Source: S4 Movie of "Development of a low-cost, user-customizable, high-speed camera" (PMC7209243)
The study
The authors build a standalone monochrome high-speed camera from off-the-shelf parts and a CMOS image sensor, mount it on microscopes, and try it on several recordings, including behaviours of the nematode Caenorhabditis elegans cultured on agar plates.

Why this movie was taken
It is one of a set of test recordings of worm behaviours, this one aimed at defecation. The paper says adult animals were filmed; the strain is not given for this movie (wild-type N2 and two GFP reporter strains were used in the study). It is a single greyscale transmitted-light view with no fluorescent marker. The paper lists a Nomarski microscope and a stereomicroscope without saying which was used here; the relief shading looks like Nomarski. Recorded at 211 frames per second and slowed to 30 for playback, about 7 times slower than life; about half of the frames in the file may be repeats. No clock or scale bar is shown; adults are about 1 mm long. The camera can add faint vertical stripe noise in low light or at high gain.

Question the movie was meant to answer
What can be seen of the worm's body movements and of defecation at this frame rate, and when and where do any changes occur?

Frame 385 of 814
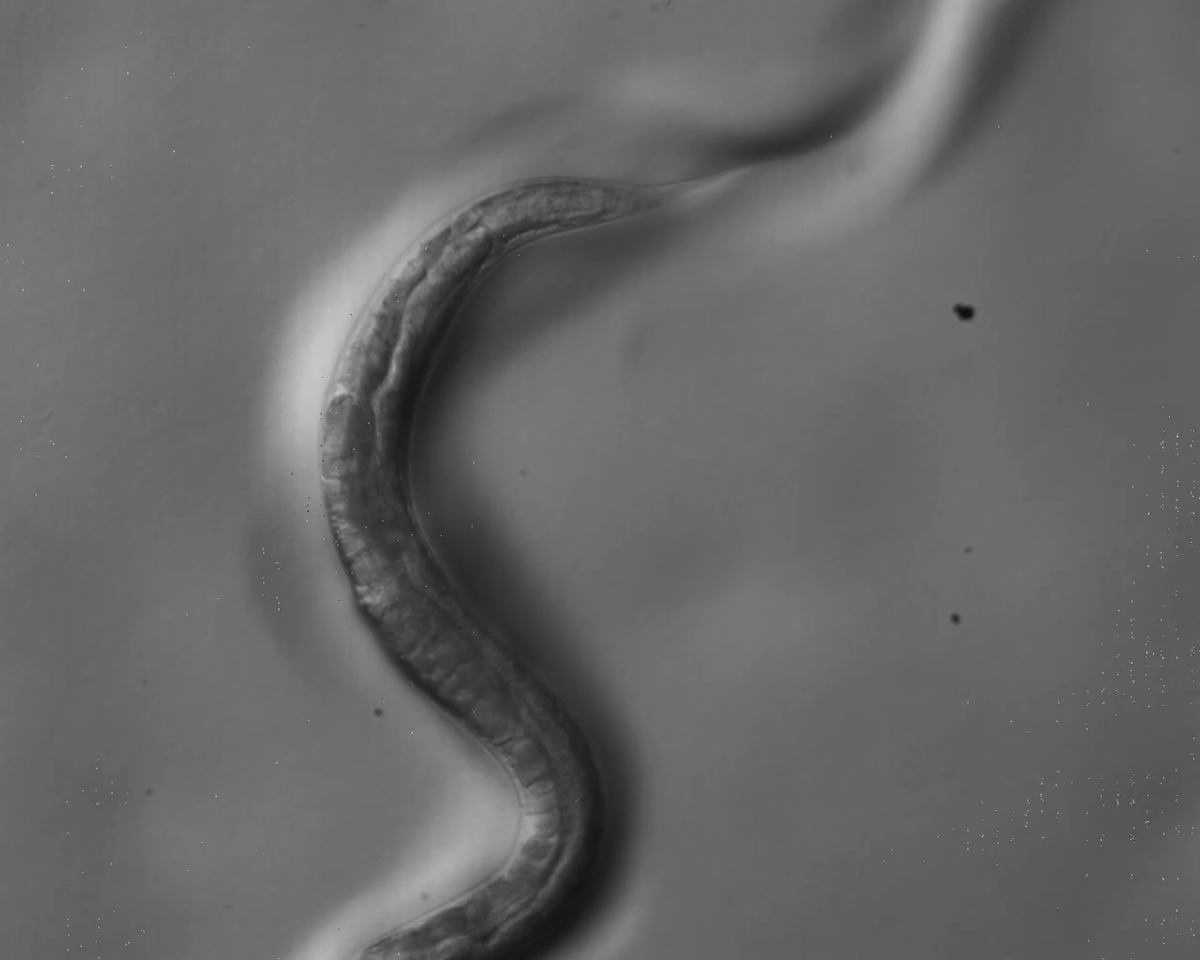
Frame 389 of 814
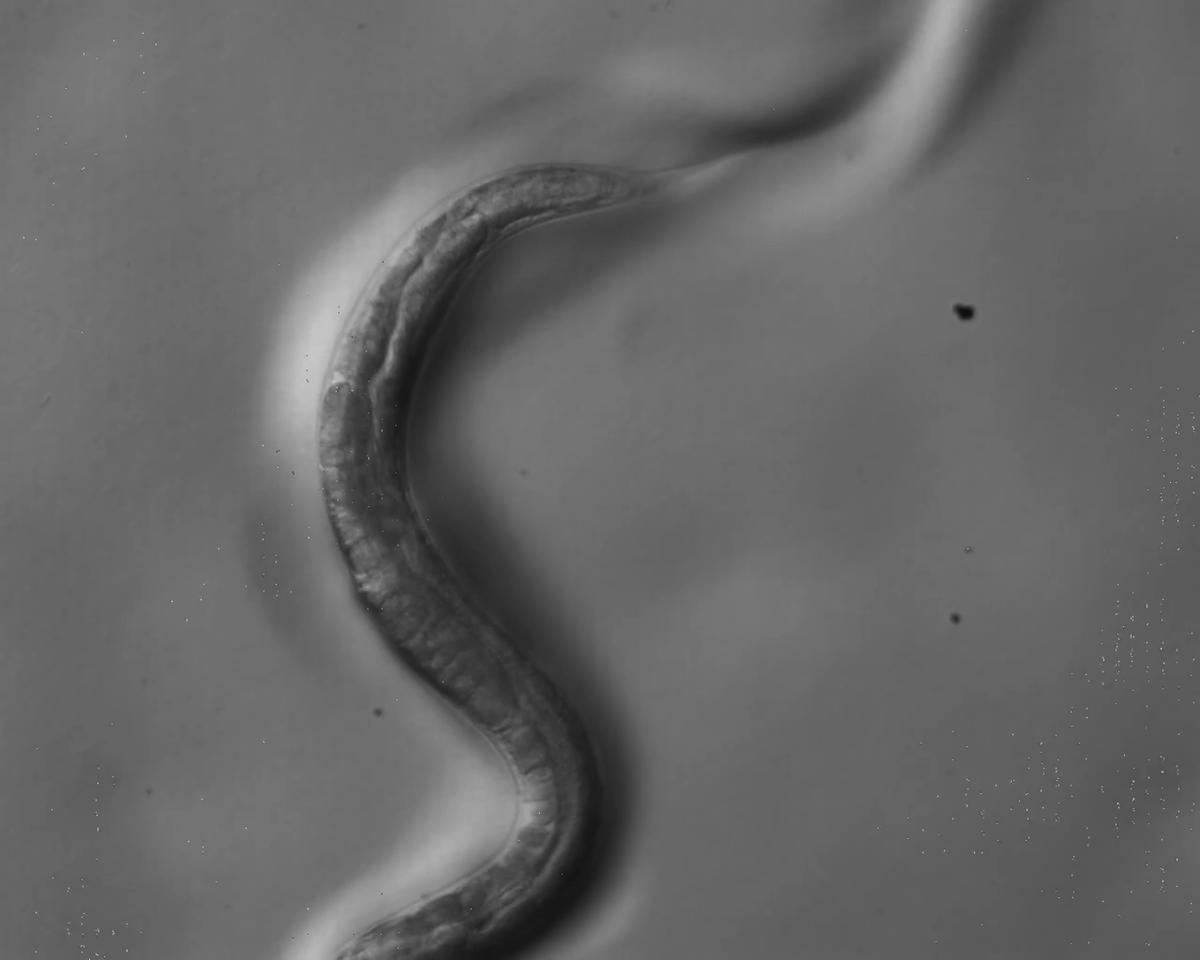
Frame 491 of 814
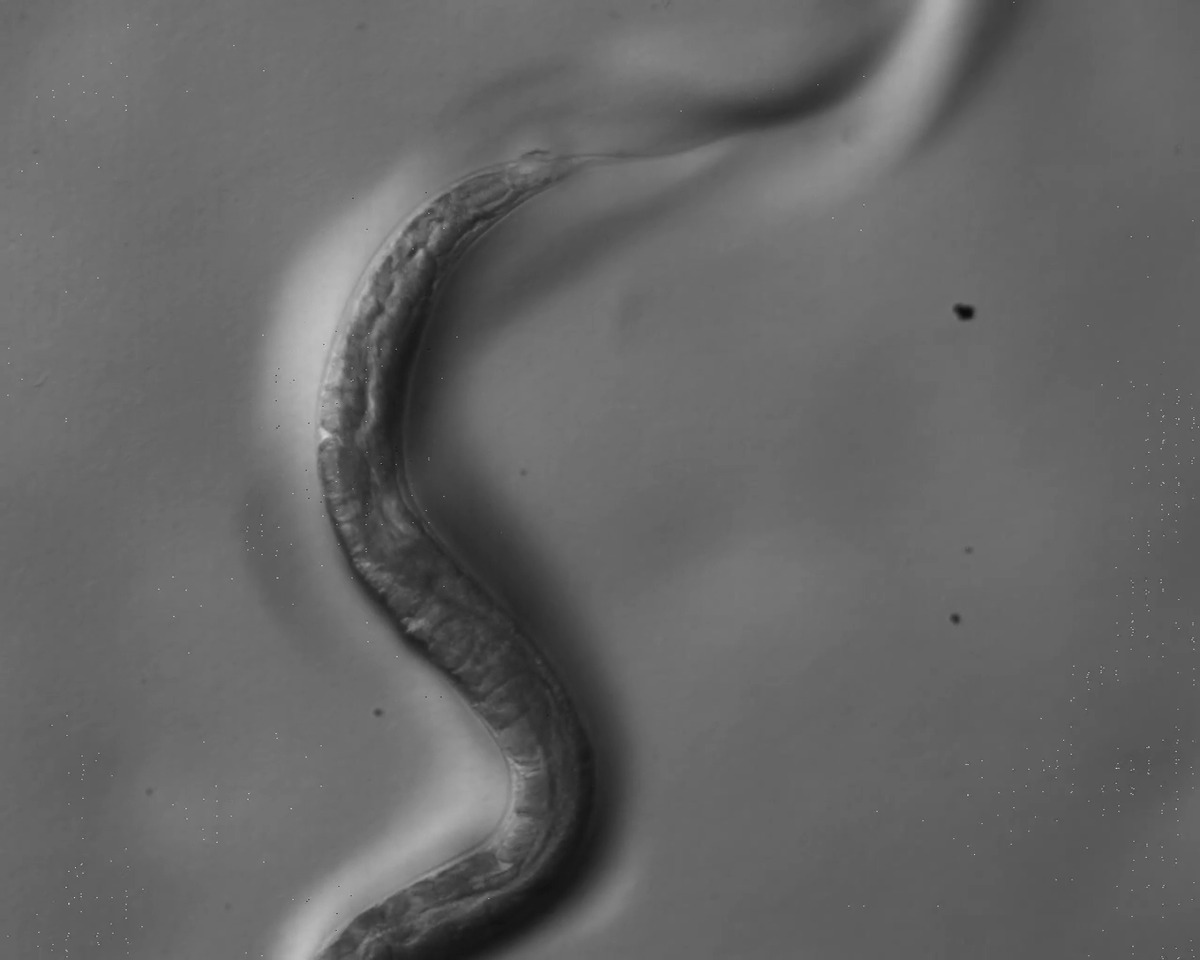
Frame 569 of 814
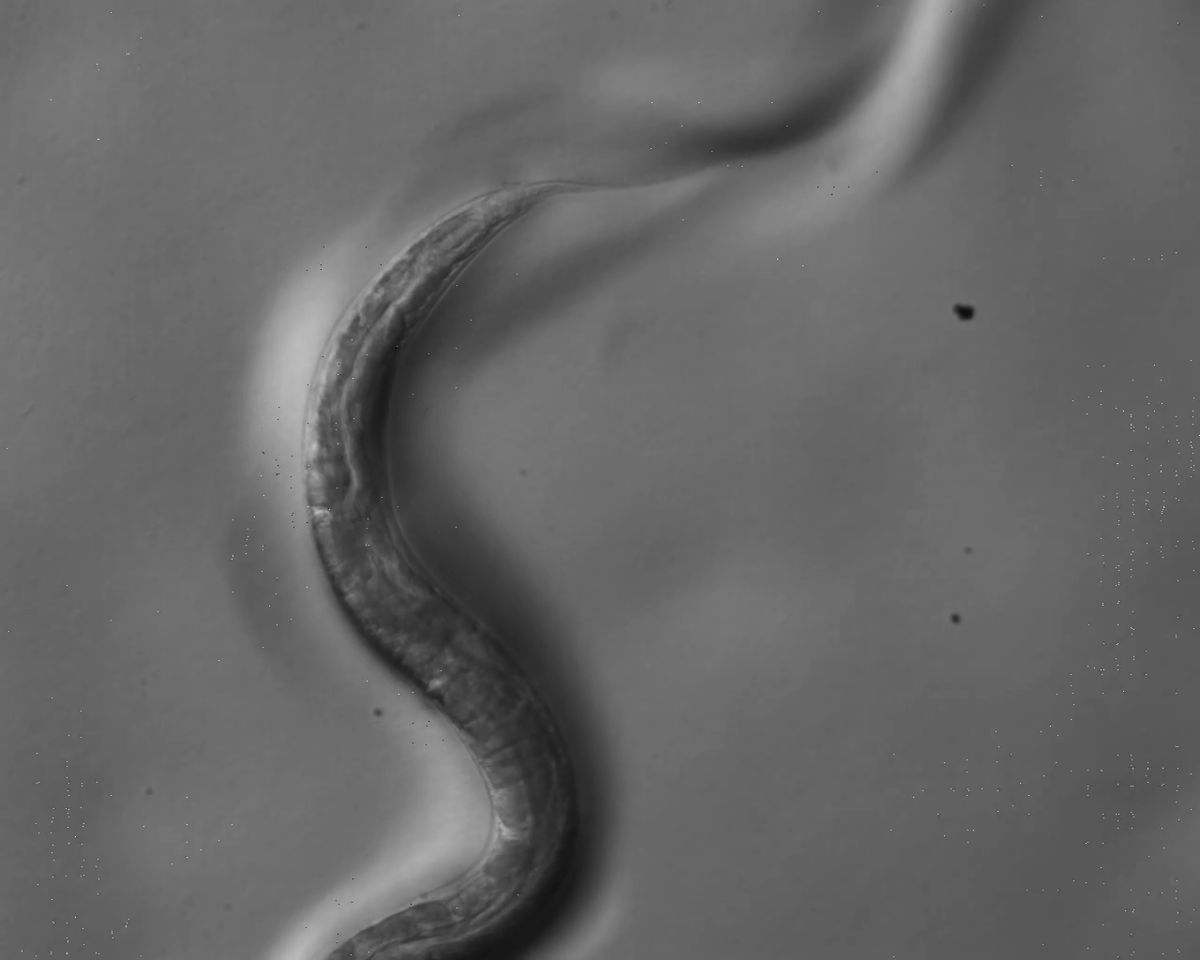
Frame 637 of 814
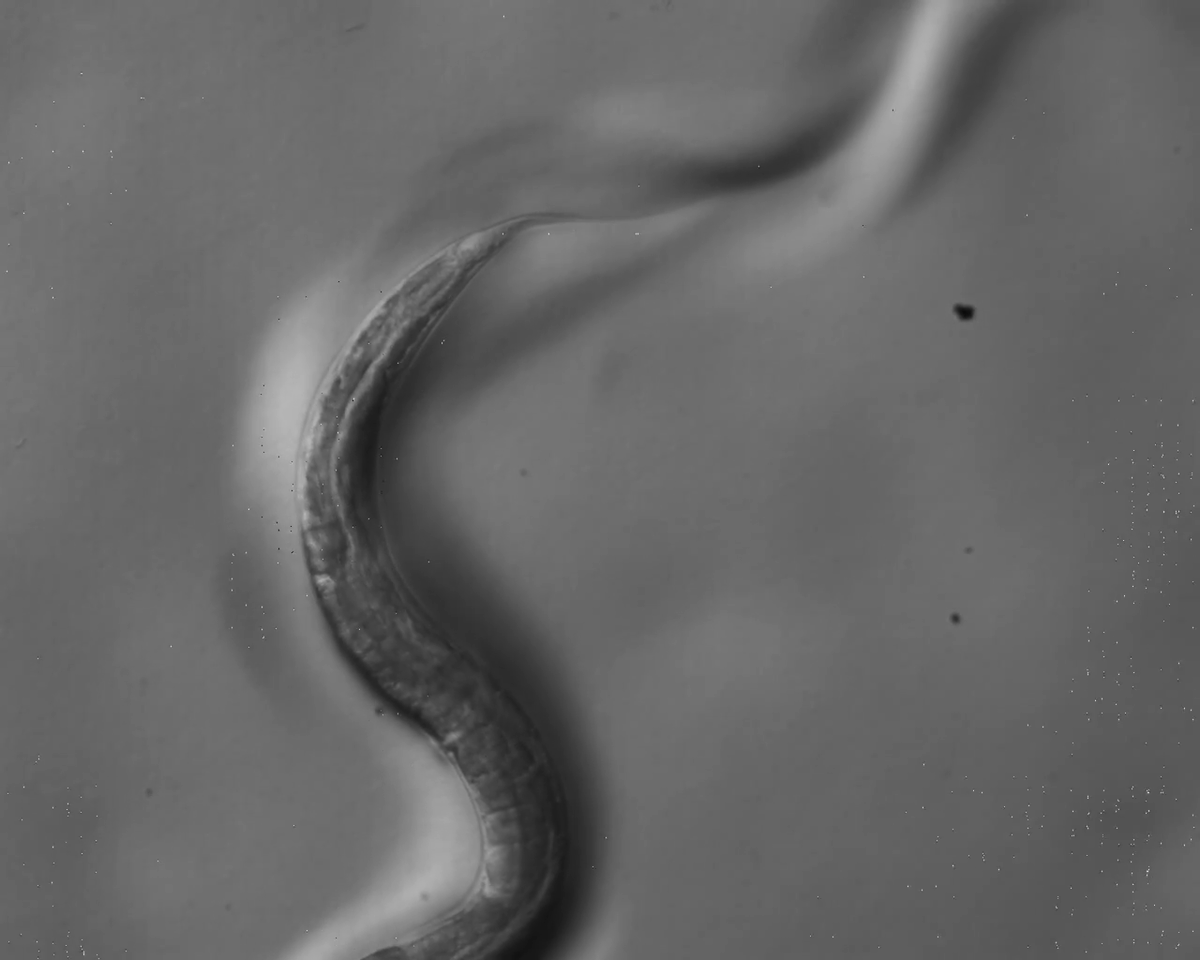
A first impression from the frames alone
The posterior squeeze builds for about 0.2 s before the anus opens abruptly. The tail base is drawn headward and the boundary beside the intestine wrinkles from about 441. The anal hump appears only at 487–489, within about 10 ms. A slow rise followed by a sudden opening resembles a loaded valve: intestinal and enteric muscles may raise pressure against a closed sphincter until the anal depressor opens it. The alternative is simply staggered activation of the enteric muscles. Ordinary-rate filming could easily merge these two steps. The valve interpretation is inference.

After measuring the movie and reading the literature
Worm's rear shortens before its anus opens
In one expulsion by one worm, the rear of the body shortened slowly for about a quarter of a second while the anus looked shut; a waste streak then appeared within about a hundredth of a second and the rear shortened about four times faster.

The tests that would decide between a loaded valve and staggered muscles, namely pressure, muscle calcium and repeat expulsions, cannot be run here. What follows is 1 of 1 expulsions in one animal.

A nematode empties its gut in order: rear body wall contracts, then front, then the enteric muscles expel the contents. At frame 1 the tracked rear is short and it lengthens until about frame 430; that this is recovery from the rear contraction is inference, since the bend also changes.

The observation holds. The dish jolts about 11 px around the opening, so I tracked landmarks inside the worm. Gonad tip to gut end is steady at 126.6 px, falls from frame 435 (433-437) to 117.5 px at 485-487, then falls about four times faster to 107 px. No hump is visible at 487; hump and streak are there at 489, when image change at the anus jumps about sixfold. So shortening leads opening by 0.23-0.26 s at 211 fps. The reader's onset, 441, is a few frames late.

Of the reader's two refutations, one came out against refutation: shortening does not start with the opening. The other is only partly answered. The bend change seems too small, and this distance shows no such fall elsewhere; but single segments do shorten later without expulsion (C-D over 661-721, M-A over 571-781), and no full cycle without expulsion is in view.

The valve reading is partly supported. The rate change at the opening, and the fast step's confinement to the last chamber, fit a released outlet. They fit a second muscle firing later equally well. Against a squeeze at the gut end alone, the segments ahead begin to shorten as early as the last chamber, and there the two-step shape is weak or absent. A body-wall share is therefore possible. The order of movement at 489-491 is also not clean, because an area further forward changes at the same frame. A dark slit in front of the chamber that breaks up at 491 is suggestive only. A jolt-triggered opening cannot be excluded.

The source paper does not report this: its text names defecation and Fig 7D is one still. The nearest paper opened compares calcium in the intestinal muscle and anal depressor; another gives a 215 ms lag between the two motor neurons. What is left as new is the sub-second movement timing in one event. No other movie opened can test it.

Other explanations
These overlap, so the figures need not sum to 100%. 1) Staggered muscles without load: intestinal muscle first, anal depressor about 0.2 s later. FOR: the neurons are themselves staggered. AGAINST: nothing here; untested. About 40%. 2) Body-wall contraction supplies the slow step, renewed behind or secondary to the front contraction that comes immediately before expulsion. FOR: A-C and C-D shorten too, from the same time or earlier. AGAINST: the fast step is local. Front of worm off screen. About 30%. 3) Crawling or bending. FOR: C-D and M-A also shorten later without expulsion; the bend does change (total turning 70 to 63 degrees, 441-487; the local turn at A from 14 to 6). AGAINST: at an assumed 10 px off the midline this gives 1-2 px, against 9 px; A-B shows no such fall elsewhere. About 15%. 4) Late phase of the posterior body contraction. AGAINST: A-B lengthens from 100 px at frame 1 until about 430. But the bend doubles (35 to 70 degrees) in that time, so calling this recovery from that contraction is inference. About 5%. 5) Dish jolt at 483-489 triggered the opening or altered focus. FOR: coincidence in time. AGAINST: shortening began about 50 frames earlier; a larger jolt at 385-393 gave no opening. About 10% for the trigger, under 5% for the slow step.

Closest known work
NEAREST OPENED: PMC5295609. Same: intestinal-muscle and anal-depressor activity around expulsion; hermaphrodite depressor calcium rises faster than in males, and the two muscles' peaks are further apart in males. Differs: calcium, not movement or anus opening; the hermaphrodite separation value was not in the passages read and its Figure 3 was not viewed. PMC9120479 (opened): AVL spikes lead DVB spikes by 215 +/- 176 ms; expulsion needs intestinal, sphincter and depressor muscles in synchrony. Similar lag size, perhaps by chance; neurons, not muscle movement. PMC9492717 (opened): DIC of gut flow; contents gather in the rear and are then expelled; no sub-second lag in passages read. PMC10349088 (opened): the front contraction begins about 3 s after the posterior one, immediately before expulsion. PMC3784516 and PMC4657007: found, not opened. Thomas 1990 not read. LEFT AS NEW: only the sub-second movement timing, in one event.

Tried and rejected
First crops cut off the anus; re-cropped. First speck tracking failed and a memory error was fixed. The speck is fixed on the optics while the dish moves, so it cannot correct drift; distances inside the worm were used. The dish-groove match hits its search limit outside about 387-513. Track 'dors' lay off the body; 'V1' on its edge; neither is used. I dropped my earlier claim that the chamber clearly moves after the anus, because the area ahead of it also changes at 489. Several searches found no matching movement study.

